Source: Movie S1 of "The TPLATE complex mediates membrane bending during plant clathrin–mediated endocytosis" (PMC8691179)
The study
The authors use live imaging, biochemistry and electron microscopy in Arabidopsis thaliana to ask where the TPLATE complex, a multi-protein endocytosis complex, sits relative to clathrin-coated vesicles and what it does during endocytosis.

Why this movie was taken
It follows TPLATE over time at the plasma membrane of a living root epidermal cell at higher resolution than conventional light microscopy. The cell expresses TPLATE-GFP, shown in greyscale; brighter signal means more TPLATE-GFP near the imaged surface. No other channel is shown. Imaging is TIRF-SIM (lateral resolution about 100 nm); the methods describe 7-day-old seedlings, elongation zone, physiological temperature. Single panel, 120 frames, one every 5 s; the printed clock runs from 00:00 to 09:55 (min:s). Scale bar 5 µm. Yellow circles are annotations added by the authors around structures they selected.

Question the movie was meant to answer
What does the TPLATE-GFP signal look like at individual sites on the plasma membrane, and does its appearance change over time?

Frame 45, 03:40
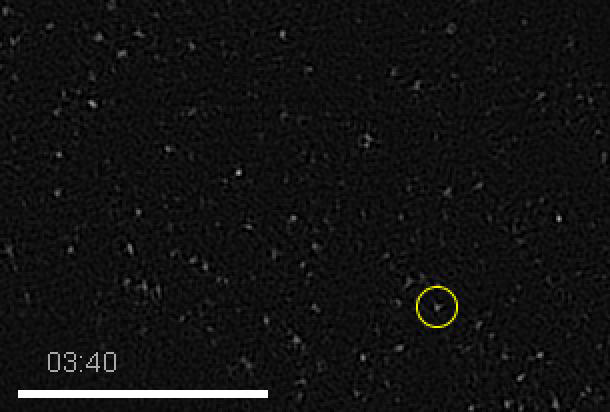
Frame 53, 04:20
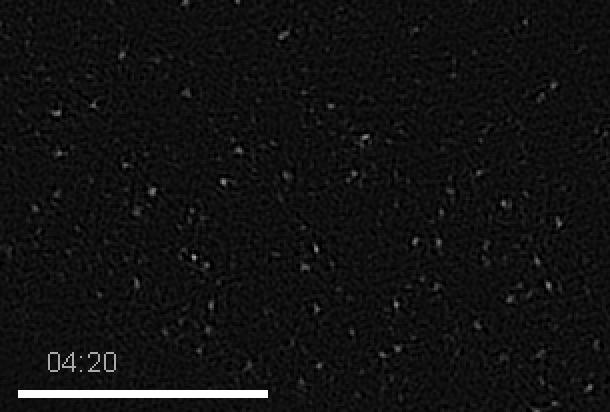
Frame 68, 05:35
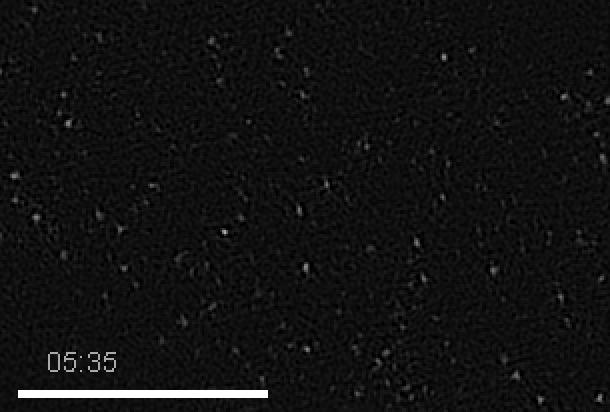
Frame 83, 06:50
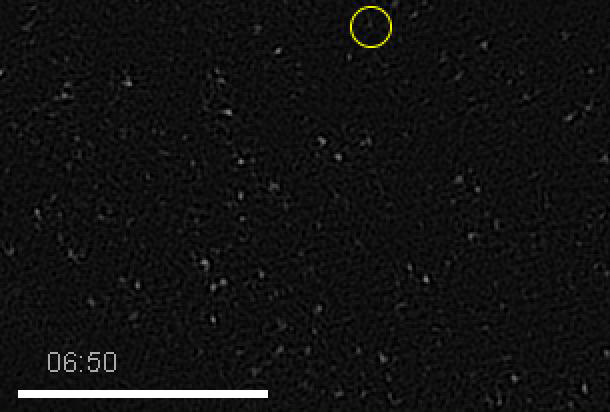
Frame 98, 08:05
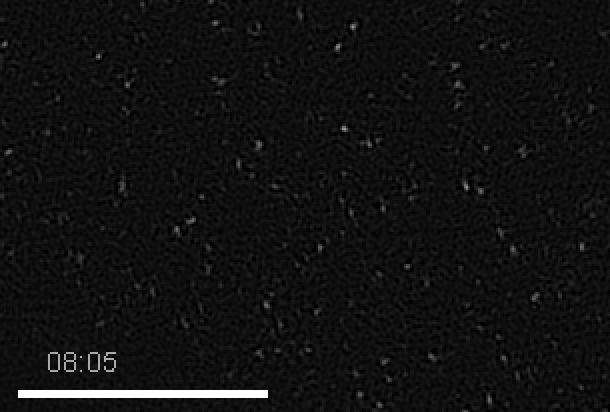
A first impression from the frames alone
A stable open TPLATE loop that never closes, then an empty gap and repeated assembly at the same place. Seen in frames: TPLATE surrounds a dim centre about 140 nm across from 03:30 to about 06:05, its brighter side moves from right to left after 04:20, the place is empty at 06:15-06:25, signal is back at 06:30-06:35 and an open form returns near 07:30. The contact sheets still show signal there at 07:55 and 08:30. This is far longer than most sites (middle half 45-85 s) and lacks the compact ending. Inference: a stalled wide coat with exchanging rim TPLATE, or a membrane hotspot used repeatedly. The gap favours the second.

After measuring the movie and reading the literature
A TPLATE ring rebuilt repeatedly at one spot
At one site in one living root cell, a ring of the plant endocytosis protein TPLATE about 160-180 nm wide stays open for nearly three minutes, vanishes for 15 seconds and forms again around the same centre, where an earlier, dimmer ring had already been.

The cause cannot be tested here: clathrin, depth and exchange were not imaged with this site, and the other movies are tomograms (a check for S2; legend for S3). What follows concerns one site in one cell.

In plant endocytosis TPLATE is thought to appear as a spot, open into a ring around the budding membrane and close again within about 45 s. The uncircled site flagged by the reader behaves differently. From frame 43 to 75 TPLATE forms an annulus about 180 nm across, with a nearly dark centre in 32 of 33 frames; compact long-lived sites score as rings in 3% of frames at the median. Its bright side moves from right to left, then shifts with a memory of 15-20 s and no steady rotation. In frames 76-78 the site is at background while neighbours remain. A ring then returns, dimmer and in 29 of 37 frames, until about frame 116. A still dimmer first episode, frames 1-24, is a ring only when averaged (14 of 24 frames).

The three centres lie 5-35 nm apart after drift correction, well inside the ring radius. Of 403 scored tracks in the movie, three average to a sustained ring, and all three are the episodes here. Together these suggest that something at this place outlasts the TPLATE.

Several measurements go against the reader's wording. Signal is weak and central before rings two and three, and the last frames, 75 and 116, are more central, so a quick closure is possible; the single-frame measure depends on the centre chosen. Duration is not unusual either: 39 of 425 tracks last at least as long.

Re-use of places is common in this cell: 58 of 365 new tracks start within 80 nm of a finished one after a dark interval, against 10.5 expected from displaced positions. But no other re-used site is a sustained ring, and the excess weakens with longer gaps, so local dimming of persistent structures may contribute.

I favour a lasting feature with TPLATE turning over at its edge, at about 50%. Independent pits at a hotspot, or a local movement out of the evanescent field, remain open. Clathrin imaging at such a site would decide.

The paper reports rings, but I found neither this persistence nor re-formation in the passages, Figs 1 and 2, or Figs S1, S2 and S6. The nearest known result is the animal-cell clathrin hotspot. What is new is one plant TPLATE ring formed three times about one centre.

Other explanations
R1 (about 27%). Hotspot with independent wide pits, nothing surviving the gap. For: empty gaps, weak central signal before rings two and three (frames 37-40, 79-81), re-use elsewhere in this cell. Against: each ring lasts 165-190 s against about 42 s for plant CME (PMC7012609); centres coincide within 35 nm; none of the other re-used sites gives a sustained ring.
R2 (about 15%). One structure persists and moves locally out of the evanescent field. For: signal is depth-sensitive, gaps are short, and re-use excess is mostly short-gap. Against: neighbours within about 1.4 µm stay visible and the loss is complete in 1-2 frames. Not excluded.
R3 (about 5%). Optical ring: TIRF-SIM shows a coated dome as a 100-200 nm ring because its top is dimmer (PMC9532848), or reconstruction hollows a broad blob. Against: other long sites stay compact, bright sectors move, and the authors report rings in 3D SIM and around clathrin. Persistence and re-use would remain, but not a rim location.
R4 (about 3%). Passing spots, noise, drift or fixed pattern. Against: 32 of 33 ring frames, the ring moves with the sample, re-use about five times the displaced null.

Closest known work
NEAREST: PMC2731173 (opened by keyword passages): animal cells have hotspots where clathrin pits form consecutively at one place, and separate long-lived plaques. Same: re-use and longevity. Differs: clathrin and AP-2 in animal cells, sites unresolved below about 500 nm, no ring. Left as new: one plant TPLATE site where a sustained ring forms three times about one centre.
PMC8691179 (source, opened): same rings, same movie; treats them as brief, no re-formation found.
PMC7012609 (opened): plant CME about 42 s, small foci rather than plaques; no re-use or rings in the passages read.
PMC13176895 (opened by keyword): review stating no evidence of clathrin plaques in plants; in tension with this site only if its core is clathrin, which is untested.
PMC9532848 (opened by keyword): TIRF-SIM clathrin rings of 100-200 nm and long-lived giant pits in animal cells; no repeated ring at a fixed centre in the passages read.
PMC7615741 (opened by keyword): AtEH condensates exchange protein and nucleate on the plasma membrane; possible basis for turnover.
PMC6853982 (opened by keyword): AtEH/Pan1 at ER-plasma membrane contacts; a possible anchor, only a lead.

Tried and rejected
Global focus dip: rejected, neighbours remain.
Splices or repeated frames: frame differences uniform.
Whole-image phase correlation gave near-zero drift; spot tracks show about 0.05 px/frame in y (0.08 locally), and these were used.
Averaging artefact: 400 of 403 scored tracks do not average to a ring. A separate template search gave 11 candidate places; this one scored in 14 windows, and the next (587,206, frames 1-32, 7 windows) is a crescent, so partial long-lived rims may exist elsewhere.
Directed rotation: not found.
Unusual duration by itself: rejected, 39 of 425 tracks last at least 165 s.
Ring template at re-used sites in general: not found, 3 of 73 pairs, all this site.
Closure: not claimed, because the single-frame measure depends on the centre chosen.

